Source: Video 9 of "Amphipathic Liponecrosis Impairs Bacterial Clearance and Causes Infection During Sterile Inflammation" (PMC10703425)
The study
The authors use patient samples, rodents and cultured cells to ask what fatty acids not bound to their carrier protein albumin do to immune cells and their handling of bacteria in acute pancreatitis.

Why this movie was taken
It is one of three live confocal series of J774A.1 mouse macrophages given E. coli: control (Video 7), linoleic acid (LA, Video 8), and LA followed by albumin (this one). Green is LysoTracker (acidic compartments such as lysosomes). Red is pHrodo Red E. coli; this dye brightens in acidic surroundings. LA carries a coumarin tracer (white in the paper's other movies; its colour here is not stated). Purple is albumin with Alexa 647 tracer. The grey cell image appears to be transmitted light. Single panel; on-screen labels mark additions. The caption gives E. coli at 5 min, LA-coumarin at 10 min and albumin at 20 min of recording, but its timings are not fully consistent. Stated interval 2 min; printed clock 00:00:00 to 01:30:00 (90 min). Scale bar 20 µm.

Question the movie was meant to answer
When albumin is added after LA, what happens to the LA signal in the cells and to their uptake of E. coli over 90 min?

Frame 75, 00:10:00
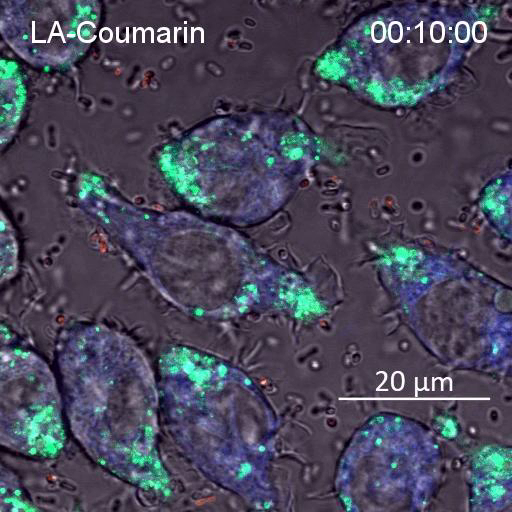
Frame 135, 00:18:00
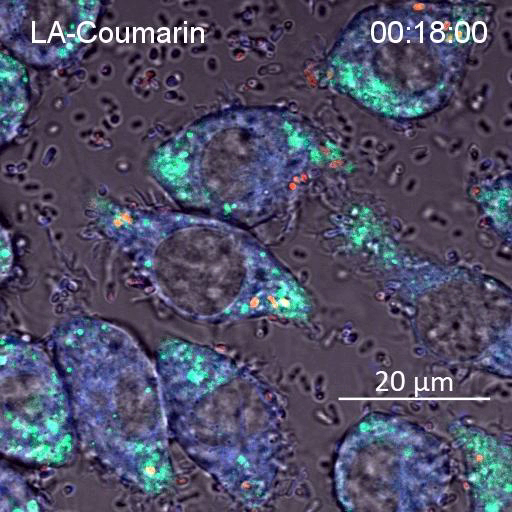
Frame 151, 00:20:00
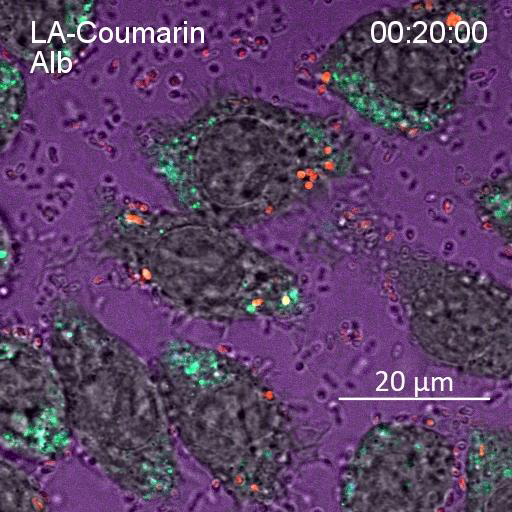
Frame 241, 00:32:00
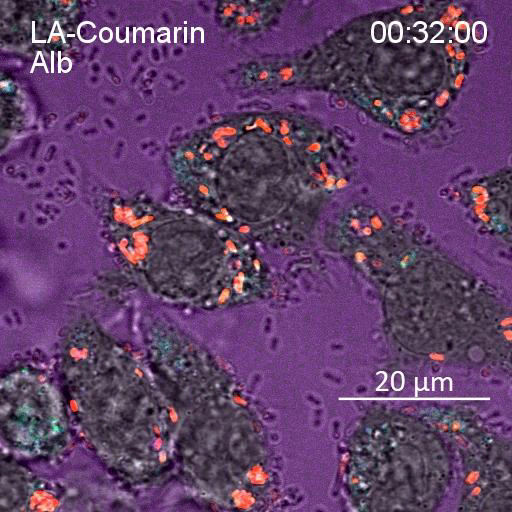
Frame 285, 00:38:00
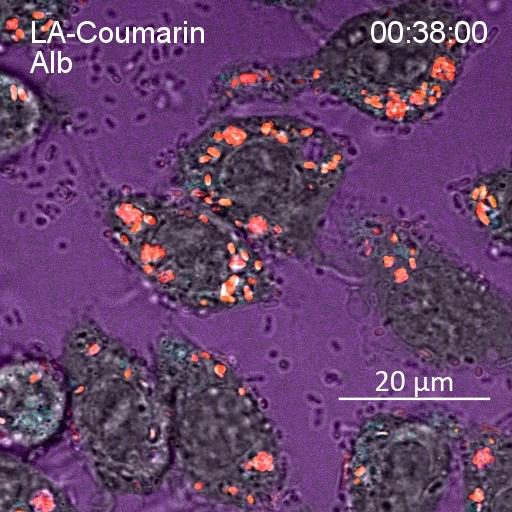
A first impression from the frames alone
LysoTracker drops in one step with albumin while pHrodo in the same cells rises. Frames: LysoTracker is strong at 18 min, falls sharply by 20 min and is weak by 32 min, while pHrodo-bright rods multiply in the same cells. Knowledge: LysoTracker is a freely exchanging weak base that tracks pH and free dye concentration; pHrodo stays attached to its particle. Inference: a pure loss of acidity predicts that pHrodo also dims, which it does not. Options are dye dilution or binding when albumin is added, focus shift, or a split between resting lysosomes that lose acidity or volume and phagosomes that stay acidic. The last would be a real organelle-specific effect of LA followed by its removal.

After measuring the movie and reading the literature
Lysosome dye fades fast when albumin is added
In all seven macrophages measured, the green lysosome dye began to fall sharply when albumin was added after a fatty acid, while bacteria inside the cells went on brightening. The movie cannot tell dye leaking away from lysosomes losing acid, though dye loss is somewhat more likely.

The tests that would settle this are missing: there is no movie of albumin without LA, none of medium alone, and no lysosomal pH probe. What can be said is what is seen, and how far it reaches.

LysoTracker is a green dye that collects in acidic vesicles; pHrodo is a red dye fixed to the bacteria. In 7 of 7 measured cells of this one movie, green fell faster across the albumin frame than in the ten minutes before: 28-68% was left at 20 min and 5-28% at 32 min. The median loss rate went from about 0.012 to 0.36 per min, then about 0.15. It is a sharp onset and a decay rather than one step. Strong pHrodo pixels rose from 266 to 7,139 over 18-32 min. Green is not coumarin leaking through, being unchanged at 12 min when blue is absent. A small focus shift may add to the first drop.

In control Video 7 there is no step, and green gathers in the bacteria. In Video 8, LA without albumin, both cells lose green gradually, with half-times of about 9 and 18 min. Green loss as such is therefore not special to albumin. Fig. 3J, a different field, still shows bright green just after albumin, so the abrupt drop may not be reproducible.

The reader argued that loss of acid should dim pHrodo. It need not: red rises mainly because more bacteria are eaten, and says nothing about the other vesicles. I asked whether evidently acid phagosomes hold green. At 26-34 min, 0 of 222 pHrodo object-observations did, against 99 of 108 in Video 7. But only 4 of 24 did before albumin, so loss of green from an existing phagosome rests on about one untracked object. Missing dye, lysosomes that no longer hold dye, and failed fusion all predict the 0 of 222.

I lean to dye loss, about 50%. Cells were stained and then washed twice, so escaped dye was not replaced, and albumin could act as a sink. Binding is untested, and albumin did not strip JC-1 from PA-treated cells in Video 4. Lysosomal injury by LA is about 25%, the proposed organelle split about 15%, focus or bleaching about 10%.

The nearest paper opened, PMC4848684, already reads 'LysoTracker low' fatty-acid-treated macrophages as lysosome damage, with palmitate and over a day. What is left as new is the abrupt timing in one movie. The source paper does not discuss it, yet its Methods define uptake by LysoTracker-pHrodo colocalisation, which makes the dye loss a caution. I class it as a probable probe artefact, not a proven one.

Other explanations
1. LA injures lysosomes (less acid or leaky), seen late or worsened around albumin addition; about 25%. For: LysoTracker vanishes in 2 of 2 cells with LA and no albumin (Video 8, half-times about 9 and 18 min); paper shows LA lowers ATP; pHrodo can stay bright at mild acidity (established knowledge). Against: in Video 9 the loss speeds up just when LA-coumarin leaves, and was slow during 8 min of LA. Untested: no lysosomal pH measure. 
2. True split, resting lysosomes failing while new phagosomes stay acidic; about 15%. For: 0 of 222 pHrodo objects LysoTracker-positive at 26-34 min yet red and bright. Against: same result follows from absent dye; the pHrodo rise is mostly new uptake and does not report lysosomal pH. 
3. Focus, gain or bleaching as main cause; about 10%. For: sharpness changes a little at the step; LysoTracker also declines slowly in Video 7 (about 45%, 14-40 min). Against: continuing loss for 12 min in cells of different height; bleaching predicts no onset at albumin.

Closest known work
PMC10703425 (source, passages and Fig. 3 opened): same experiment; reports coumarin loss and phagocytosis rescue, not LysoTracker kinetics. 
PMC4848684 (opened), nearest known result elsewhere: fatty-acid-stressed macrophages counted as 'LysoTracker low' by flow cytometry, read as lysosome damage. Same: fatty acid, macrophage, LysoTracker loss. Differs: palmitate bound to albumin plus LPS, 24 h, dye added after treatment. 
PMC5867146 (one passage opened): LysoTracker Red crosses membranes rapidly and is a P-glycoprotein substrate, so its level depends on transport. Differs: no fatty acid or albumin. 
PMC12570321 (passages opened): dextran pH probes in J774 lysosomes, the type of test needed here. 
PMC2699028 (abstract only): separates uptake, acidification and lysosome fusion of particles. 
Left as new: only the abrupt acceleration of LysoTracker loss at albumin addition, in one movie. Not found in 8 searches.

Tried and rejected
Coumarin bleed-through: rejected. Spliced or repeated frames: only display holding. Display rescaling as the whole cause: unlikely, background green matches early frames and loss continues. Albumin stripping every cationic dye: not supported by Video 4. My own first claim that phagosomes lose green field-wide (median G/R 0.67 to 0.51) is withdrawn: it depends on the 18-min frame alone, since 12-16 min was already 0.52-0.54. Whole-field integrated G-R and blue excess after 20 min were discarded because purple medium shifts their baseline. Extracellular bacterial red is a weak gain control for the same reason.

